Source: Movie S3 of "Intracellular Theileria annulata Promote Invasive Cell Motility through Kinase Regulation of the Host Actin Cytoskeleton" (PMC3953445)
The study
The authors use cultured bovine macrophage lines infected with the intracellular parasite Theileria annulata and test what the cytokine TNFα and the host kinase MAP4K4 do in host cell movement, invasion and the actin cytoskeleton.

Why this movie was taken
It is part of a test in which forms of MAP4K4 (the murine protein is called NIK) fused to EGFP are expressed in infected TaC12 cells. Here the cells were nucleofected with the kinase-dead form, EGFP-NIKD152N; other movies show the wild-type form. Filming began 30 h after transfection. This is a single-panel grey-scale DIC (transmitted light) view, so EGFP is not visible and the frames do not show which cells express the construct; a separate movie shows fluorescence. The caption gives 1 h at 1 min intervals, played 900× faster; the printed clock runs from 11 to 3610 s. The file has more distinct frames than 1 min intervals would give, so the exact interval is unsure. Scale bar 20 µm.

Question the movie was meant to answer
How do infected cells transfected with kinase-dead MAP4K4 behave over one hour, in shape, cell edges and position?

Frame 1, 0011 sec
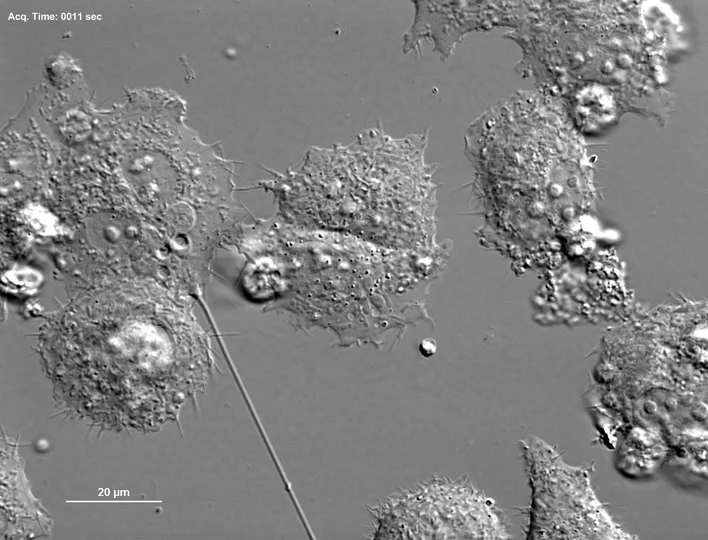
These are bovine macrophages transformed by Theileria annulata. The schizont lives free in the host cytoplasm and, as known from other work, keeps host signalling active so that the cell divides, survives and becomes invasive. It does not stand out from the organelles in DIC, where contrast comes from refractive-index gradients. Movement depends on actin polymerising behind the membrane to push out lamellipodia and filopodia, on adhesions that grip the substrate, and on myosin that retracts the rear. MAP4K4, a Ste20-family kinase, links TNFα to this cortical actin machinery in infected cells (PMC5354600). The D152N form lacks kinase activity and may compete with the endogenous enzyme, so the test is whether edges and position stay dynamic. DIC does not show expression, but the companion fluorescence movie covers this same field, and there only the lower cell of the central pair carries bright EGFP-NIKD152N. The other cells are at most faint, so they serve as neighbours for comparison.

At the start, most cells are attached and spread, many in contact, with thin lamellae and nuclei with prominent nucleoli. Short spikes fringe many edges, either filopodia or retraction fibres. One cell group is joined to a straight process over 55 µm long, probably a taut tether left by migration or division. A few rounded, refractile bodies may be dying or weakly attached cells. No broad leading lamellipodium dominates, but one frame cannot show whether edges are active.

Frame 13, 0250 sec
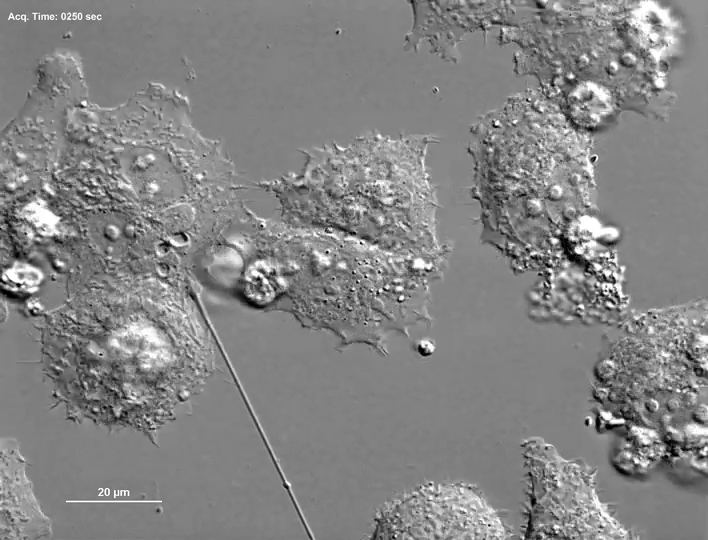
Over these four minutes the macrophages remodel their edges without moving: the cell bodies, nuclei and long tether stay almost in place, so adhesion still holds and no cell has polarised for migration. Along the lower edge of the central pair, the thin margin becomes concave arcs between pointed anchors, as expected when cortical tension pulls membrane inward between adhesions that still grip. Fine spikes there and on neighbouring cells change length and position within minutes, so cortical actin is still turning over, although some spikes could be retraction fibres rather than filopodia. The blunt process at the top of the left group broadens into a column, a local and modest protrusion.

Between the left group and the central pair, a smooth, organelle-poor dome becomes rounder and more conspicuous. It is probably a bleb, perhaps from the adjacent refractile cell, but it lies out of focus, so focus drift could exaggerate its growth.

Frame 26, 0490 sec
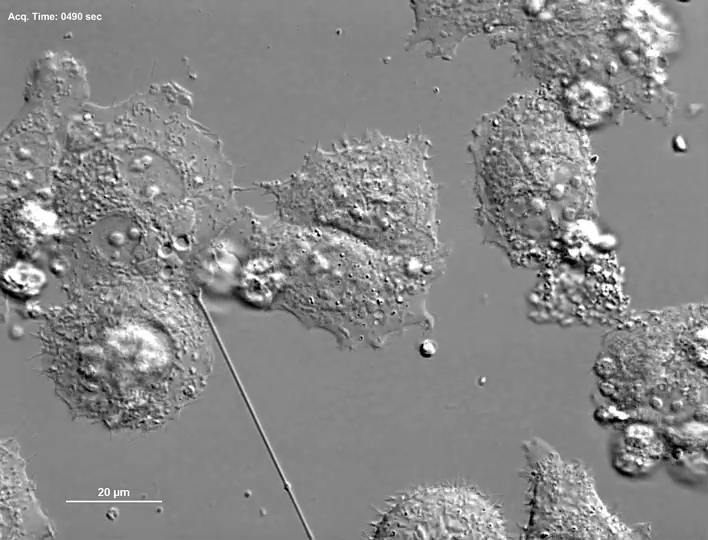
The macrophages keep recycling their cortical actin without converting it into travel: nuclei, cell-cell contacts and the long tether hold nearly the same positions. In the upper central cell, the sharp upper-left corner disappears and its margin becomes more rounded, while its partner, the EGFP-NIKD152N cell, keeps arcs between anchors along the lower edge. One corner of that cell still reaches toward a small refractile body, probably a persistent attachment. Several longer spikes on the rounded lower-left cell shorten or vanish, consistent with filopodial turnover or release of retraction fibres.

The blunt process at the top of the left group flares at its tip, probably through local actin assembly, but its cell body does not follow. The dome beside the central pair loses its smooth, inflated look and becomes smaller and uneven. This would fit a bleb retracting as cortex reassembles beneath its membrane, though focus drift remains possible. The edges are active both in the D152N cell and in neighbours without bright EGFP, so the kinase-dead protein does not freeze the cortex, and this activity is not special to it.

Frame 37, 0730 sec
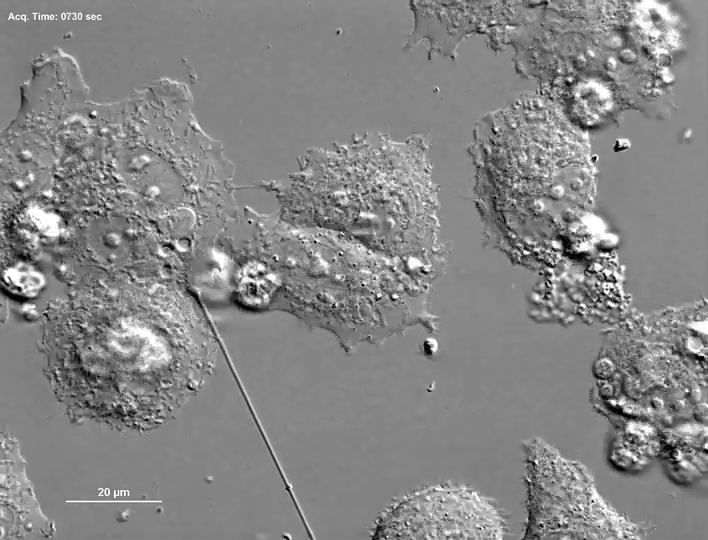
The macrophages are still working their margins without travelling, but the left group now shows the clearest local spreading so far. Its blunt top process passes through a square-ended shape and becomes a thin wedge with a pointed tip and concave sides. The neighbouring corner loses its folded, ruffled look and flattens into a thin sheet with a smooth rim. Branched actin growth probably drives such a sheet, while tension between adhesions could curve its sides. Because the nuclei do not follow, this is edge exploration rather than migration.

On the lower-right cell, a thin, spiky margin appears within about a minute beside a refractile swelling. Its spikes then shorten while a narrow margin persists, consistent with rapid filopodial or retraction-fibre turnover. In the central pair, the upper cell draws in slightly on the left but keeps its thin strand toward the left group, so that contact holds under modest retraction. The groove between the two cells looks shallower, though a focus shift could contribute.

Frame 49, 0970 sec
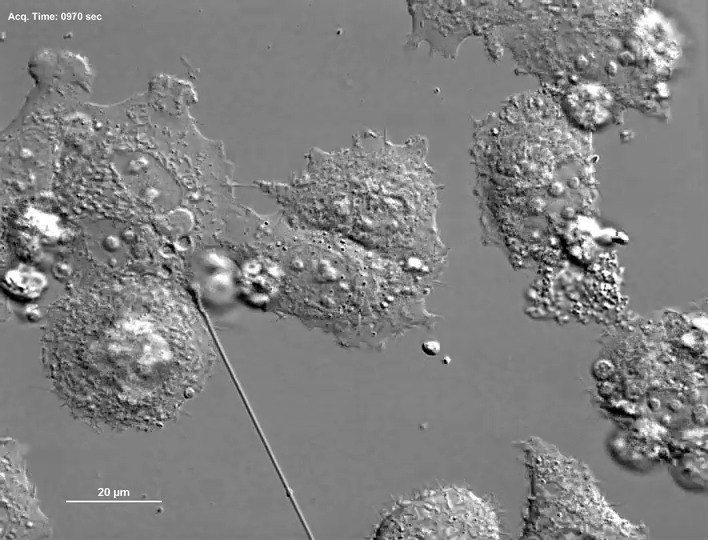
The left group does not consolidate the spreading seen by 730 sec. Its top process first widens to a square end, then narrows at the neck below a rounded, uneven tip, while the neighbouring thin sheet draws back into a small ruffled knob beside a concave margin. Probably actin still assembles at the tips, but adhesion there is too weak or brief to resist contraction, so the membrane folds back instead of advancing.

Spikes are equally short-lived. On the lower-right cell a fan projects from the side margin and is largely gone about a minute later; such quick appearance favours filopodia over retraction fibres there. In the central pair, the lower cell's edge loses its smooth arcs for a more irregular, spiky fringe, and the upper cell tapers toward its persisting strand.

The refractile body beside the pair becomes smooth and two-lobed again, consistent with renewed blebbing, though it remains out of focus. Nuclei and the tether hold position, so the cells still remodel without migrating.

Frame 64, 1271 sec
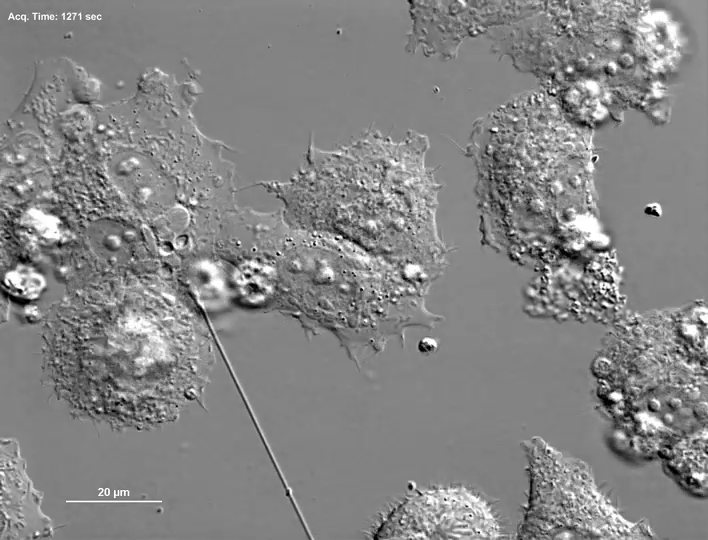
The left group spreads again at its top process. The rounded tip seen at 970 sec gives way to a broader, thin sheet, while a rounded fold forms on its flank and sits farther inward by 1271 sec. Granular cytoplasm now fills part of the sheet, but the nuclei have not followed. This resembles a dorsal ruffle carried rearward by actin flow; macropinocytosis is possible, but no closed vesicle is resolved.

In the central pair, the D152N cell has been making a slow, quiet spread on its far side. By 1211 sec a thin sheet there has crept about 5 µm past its position at 11 sec and reaches the left group, so actin can still extend this cell's edge although its body does not travel. Its lower margin instead recedes into deep arcs between long, tapered points, which are probably retraction fibres left at adhesions. The upper cell grows a new, longer spike from its upper corner and keeps its strand.

A small refractile body that touched the tall cell's bright protrusion at 970 sec is free a minute later. It had drifted in from open medium over the previous ten minutes, so this is debris letting go, not material shed by the cell. The tether holds and no cell migrates.

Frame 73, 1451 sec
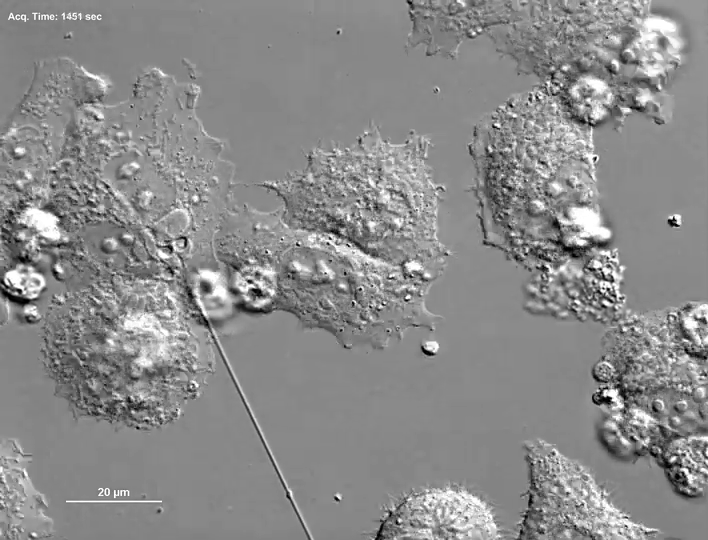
The macrophages mainly pull in and reshape their edges during these three minutes, and still do not migrate: nuclei and tether hold position. In the central pair, the D152N cell's long points shorten within about a minute and leave a smoother, scalloped rim, while its right corner stays extended. This fits retraction fibres releasing as adhesions let go. The upper cell's new long spike is still present at 1331 sec and gone by 1391 sec, but its strand persists, so that attachment is more durable.

The lower-right cell draws in its left margin, leaving rounded bodies standing out from it, while swellings below become more prominent. Contractile pressure could drive blebbing here, although these parts are partly out of focus.

The left group's fold does not continue inward; it becomes a bright, pointed ruffle at the sheet's corner, weakening the earlier idea of steady rearward transport. The conical cell at the bottom shows a similarly brief burst: its smooth tip becomes ruffled, then spiky. On the tall cell, a thin margin becomes clearer along the lower left, probably local spreading.

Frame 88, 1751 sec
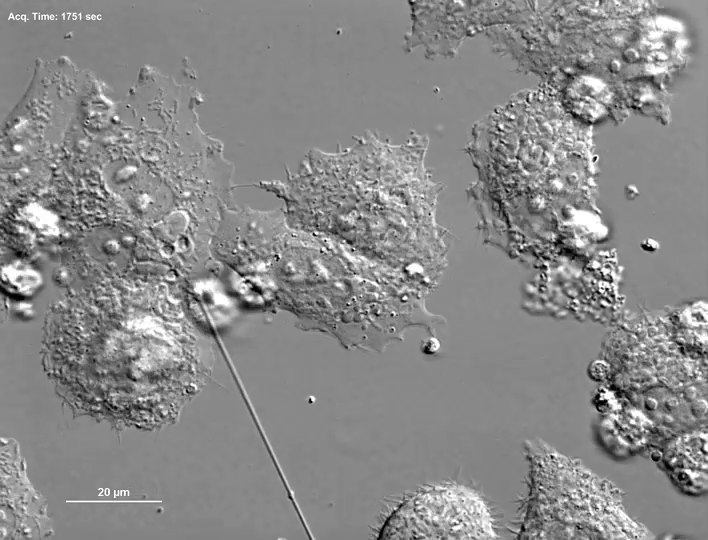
The macrophages again give up part of what they had spread, and nuclei and tether still hold position. In the left group, the bright ruffle at the sheet's corner flattens within about two minutes and the corner then draws inward, leaving a sloping margin and a ruffled knob below it. The neighbouring process tapers to a narrow tip as its side straightens. A thick fold appears on that cell's right margin and flattens within about a minute. Actin probably still lifts the membrane, but the sheets lack lasting adhesion and contraction reclaims them.

On the tall cell, the smooth left margin breaks into a ragged, spiky edge, so the spreading suggested earlier did not consolidate. The central pair's lower cell keeps its right corner anchored as the membrane beside it curves into deep arcs, consistent with tension between adhesions. The upper cell's strand persists. The groove between the two fades again, and the nearby refractile body looks flatter, though focus drift could explain both.

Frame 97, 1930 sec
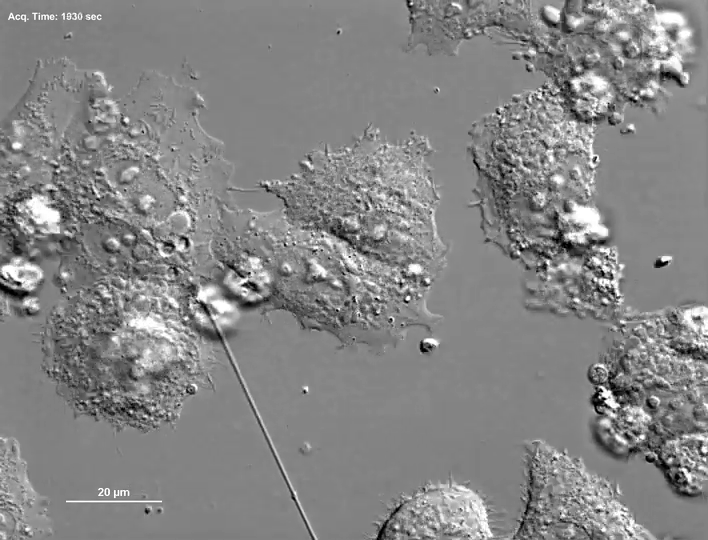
The macrophages' clearest response now is a burst of blebbing in the upper-right cells, with no migration: elsewhere nuclei and the tether hold position. Between 1871 and 1930 sec several rounded, smooth bodies appear around the notch and lower margin of this group, as its pointed lower corner draws in and fine strands open toward the flat neighbour. Contraction probably pulls in the weakly attached edge and raises pressure, so membrane bulges where it separates from the cortex. A focus shift could add contrast, but not the change in outline. Cell death is possible, but one abrupt change cannot show it; in three-dimensional gels, Theileria-infected macrophages bleb as a normal part of invasion (PMC3782453).

In the left group, the second cell's narrowed top process opens into a broad, thin sheet, so its retraction was reversible, while the first cell's sheet beside it stays spread. The tall cell's left margin briefly forms a folded rim, then a few spikes. The drifting refractile body touches that cell's bright protrusion again near 1871 sec and moves off within about a minute. The out-of-focus body beside the central pair slips a few µm over the base of the tether, so it is probably only loosely held. The central pair keeps its strand and anchored right corner.

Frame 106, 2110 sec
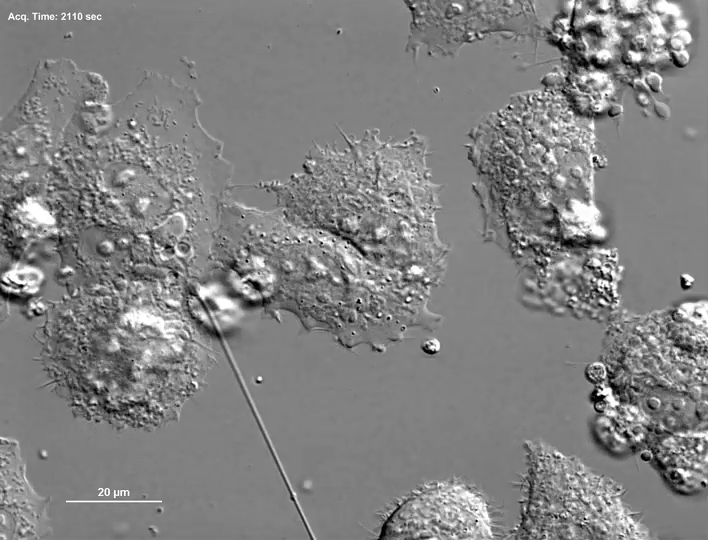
The blebbing in the upper-right cells does not subside but becomes a collapse. Over three minutes, the spread, granular surface there condenses into a cluster of smooth, rounded bodies. The edge facing the neighbouring flat cell draws back, leaving thin strands that are probably retraction fibres. By 1991 sec a smooth bleb hangs from the lower margin; by 2050 sec several are elongated, and by 2110 sec they are rounder, some on narrow stalks. Strong myosin contraction with loss of adhesion would pull the cell in and force membrane off its cortex. Sustained shrinkage makes apoptosis more likely than before, but contractile rounding without death remains possible. The matching fluorescence field shows no bright EGFP in this group, so high expression of D152N is not an obvious cause.

The other cells stay attached, with nuclei and tether in place. The left group keeps its thin sheets, while the central pair's upper cell raises longer, straighter spikes, probably filopodia. The tall cell pushes out a pointed corner by 2050 sec and largely withdraws it a minute later.

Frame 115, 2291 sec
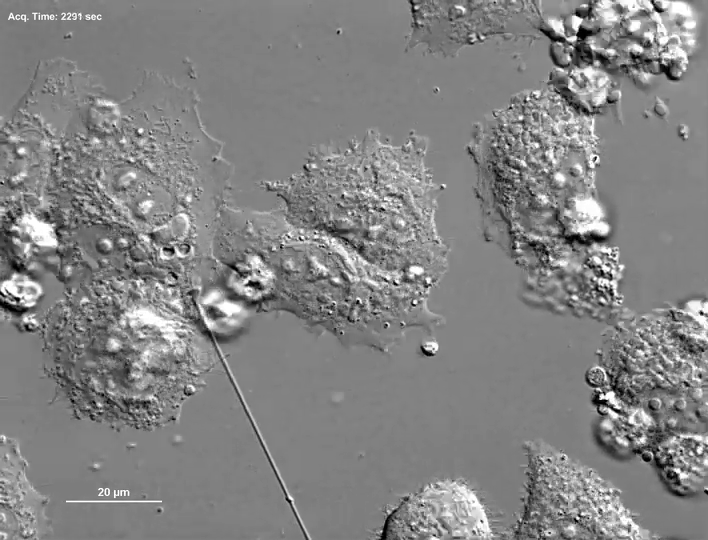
The collapsing upper-right group keeps pulling in and leaves membrane behind. Of the rounded bodies that hung below it, some are drawn back into the mass by 2170 to 2230 sec, while one stays on the substrate as a teardrop, with a smaller dot beside it and a fine strand leading back to the mass. This fits membrane still held by an adhesion as the cell retracts, rather than blebs pinching off. New smooth swellings meanwhile crowd the edge facing the flat neighbour. Sustained blebbing and shrinkage keep apoptosis possible, but DIC alone cannot show caspase activity or loss of membrane integrity.

The neighbouring cells remain spread, with nuclei and tether in place, so only this group has failed so far. In the central pair, the upper cell's long spikes shorten or vanish. Its strand still reaches the left group at 2230 sec and is hard to see at 2291 sec, when focus may have shifted. The ridge between the two cells sharpens, possibly also from focus. The left group keeps its thin sheets as the knob on the first cell's rim flattens, so this spreading outlasts earlier attempts.

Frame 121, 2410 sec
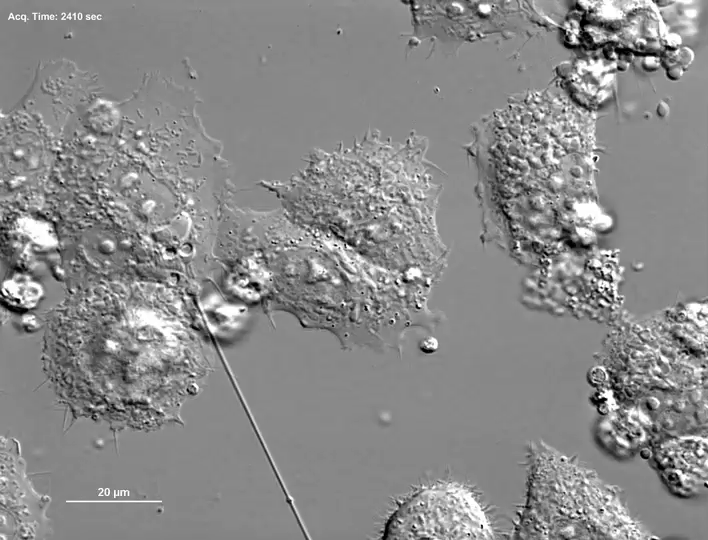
The collapsing upper-right cells are still contracting. By 2410 sec the loose cluster of rounded bodies has become a more compact, refractile mass with smooth blebs along its lower margin. Where bodies faced the flat neighbour, thin strands now span the gap, probably retraction fibres still gripping as the cell pulls in. The teardrop and the dot beside it keep exactly the same places, and a fine strand still runs from the teardrop toward the mass, so they are remnants held to the substrate. Apoptosis remains possible but unproven.

Spikes sharpen around many separate cells at once, including the round lower-left cell and the flat neighbour, so much of this is probably focus moving toward the substrate rather than a coordinated burst of filopodia. The tall cell's left margin does change outline, extending pointed corners from a thin sheet, and its refractile protrusion becomes more lobed, consistent with blebbing.

The central pair's strand can again be traced to the left group at 2350 and 2410 sec, so this attachment holds and its fading was a focus effect. The left group's sheets persist, with fine ribs appearing along their rims, and nuclei and tether stay put.

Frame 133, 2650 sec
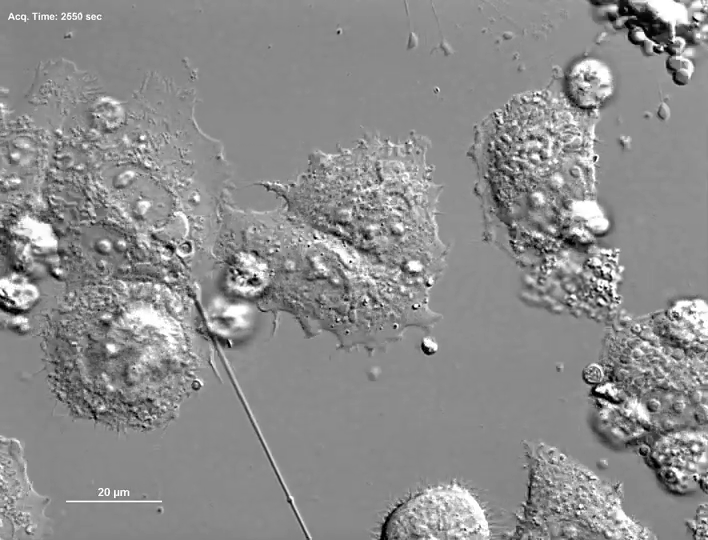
The flat macrophage beside the collapsing cells now loses its hold and pulls back almost completely within about a minute. By 2471 sec only a trace of its edge remains in view. Straight strands with swollen ends stay behind with scattered fragments on the substrate, so these are probably retraction fibres and membrane left where adhesions gripped. Contraction probably beat adhesion abruptly, perhaps helped by pull from its shrinking neighbour. This weakens my idea that only individual cells were failing, although active withdrawal without death remains possible because the cell body has left view.

The collapsing mass also shifts away, with blebs still along its lower edge. A rounded body between it and the tall cell is released and becomes a nearly smooth sphere by 2530 sec, still tied to the tall cell by fine strands.

Elsewhere adhesion holds: the left group keeps its sheet, the tether stays taut, and the central pair only recuts its margins. The rounded lower-left cell loses its longest spikes and pointed lower corner.

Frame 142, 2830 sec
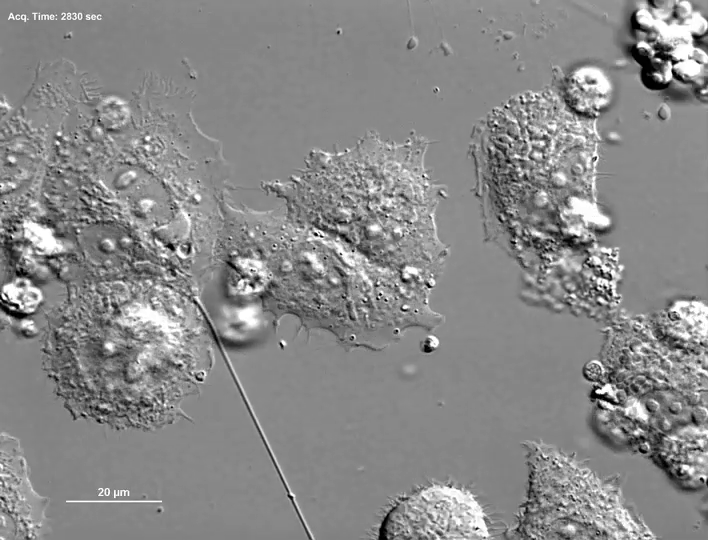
The collapsing upper-right cells go on rounding up, and by 2830 sec the mass is a compact cluster of smooth, spherical blebs, mostly clear of the substrate. Cortical contraction without adhesion would produce this. Its persistence for over ten minutes without respreading favours apoptosis, though DIC cannot confirm it. The withdrawn flat neighbour does not return; the swollen ends of its retraction strands remain and the strands themselves grow faint.

In the left group, the second cell's thin sheet begins to draw back. Its tall corner is lost, and a row of fine ribs now stands out beyond a new rim, with tips where the old edge lay. They are therefore probably retraction fibres, left where adhesions hold as the membrane between them recedes, rather than microspikes pushed forward. Below, a thin spur beside the tether is gone by 2710 sec, but the tether stays taut.

In the central pair, the D152N cell's edge becomes smoother between points and forms a deep arc near the refractile bodies. The upper cell's strand to the left group is still present. Nuclei still hold position, with no migration.

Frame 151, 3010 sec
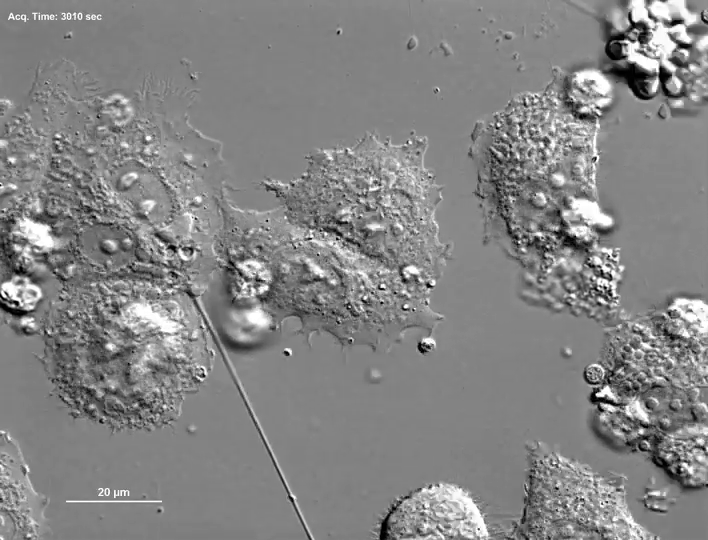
The upper-right cells stay collapsed and still do not respread. Their blebs are larger and more separate by 3010 sec, and the whole mass has swung back toward the tall cell, so it is probably loosely held and being carried rather than crawling. Granular cytoplasm is now in view beside the blebs, suggesting that part of the group is less condensed than I described. The long retraction strands left by the flat neighbour fade out over these minutes, while their swollen tips stay on the substrate, so the strands probably thinned, snapped or lifted out of focus.

In the left group, the second cell's sheet keeps receding at its outer corner by 3010 sec, while the fibres it left stay fixed. The tall cell's left margin changes from a folded rim to short-lived points by 2891 sec, then mostly draws in, another spread that failed to consolidate. The lower-right cell raises a long, thin spike at 2950 sec that is gone a minute later, consistent with a filopodium. The D152N cell's lower margin recedes into deeper arcs between sharper points as tension pulls on remaining adhesions. The upper cell's thread to the left group is still visible at 2950 and 3010 sec. Nuclei and tether hold position.

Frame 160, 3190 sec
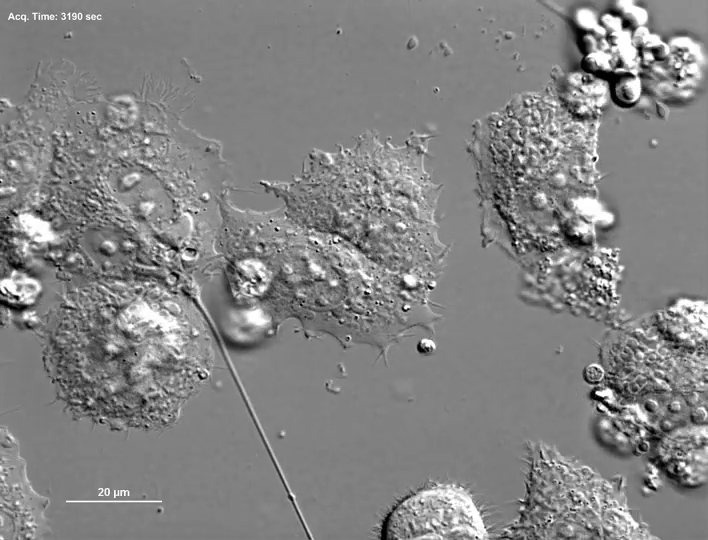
The left group's second cell now gives up much of its thin sheet. By 3130 sec its margin cuts diagonally inward, and a fan of fine filaments about 5 to 7 µm long remains on the substrate where the sheet had been. The filaments hardly change from minute to minute, unlike the spikes of other cells, so they are retraction fibres held by adhesions that outlast the membrane. This spread was long-lived, but it too has failed without moving the cell body.

The collapsed upper-right cells are still being carried. By 3130 sec the bleb cluster has swung farther toward the tall cell and lies against its refractile upper body. Beside the cluster, the granular cytoplasm noted at 3010 sec now appears as a separate rounded body, so at least two condensed cells or cell fragments are probably loosely joined here. One large, smooth bleb hangs below them. Continued blebbing without respreading still favours apoptosis, without proving it.

The tall cell's lower-left margin draws out into a pointed, smooth-rimmed sheet by 3190 sec, another local spread that may not last. In the central pair, the D152N cell's deep arcs flatten by 3070 sec as its margin fills out between the anchors; a branched spike then projects by 3190 sec, so protrusion continues despite the kinase-dead protein. Nuclei and the tether hold position.

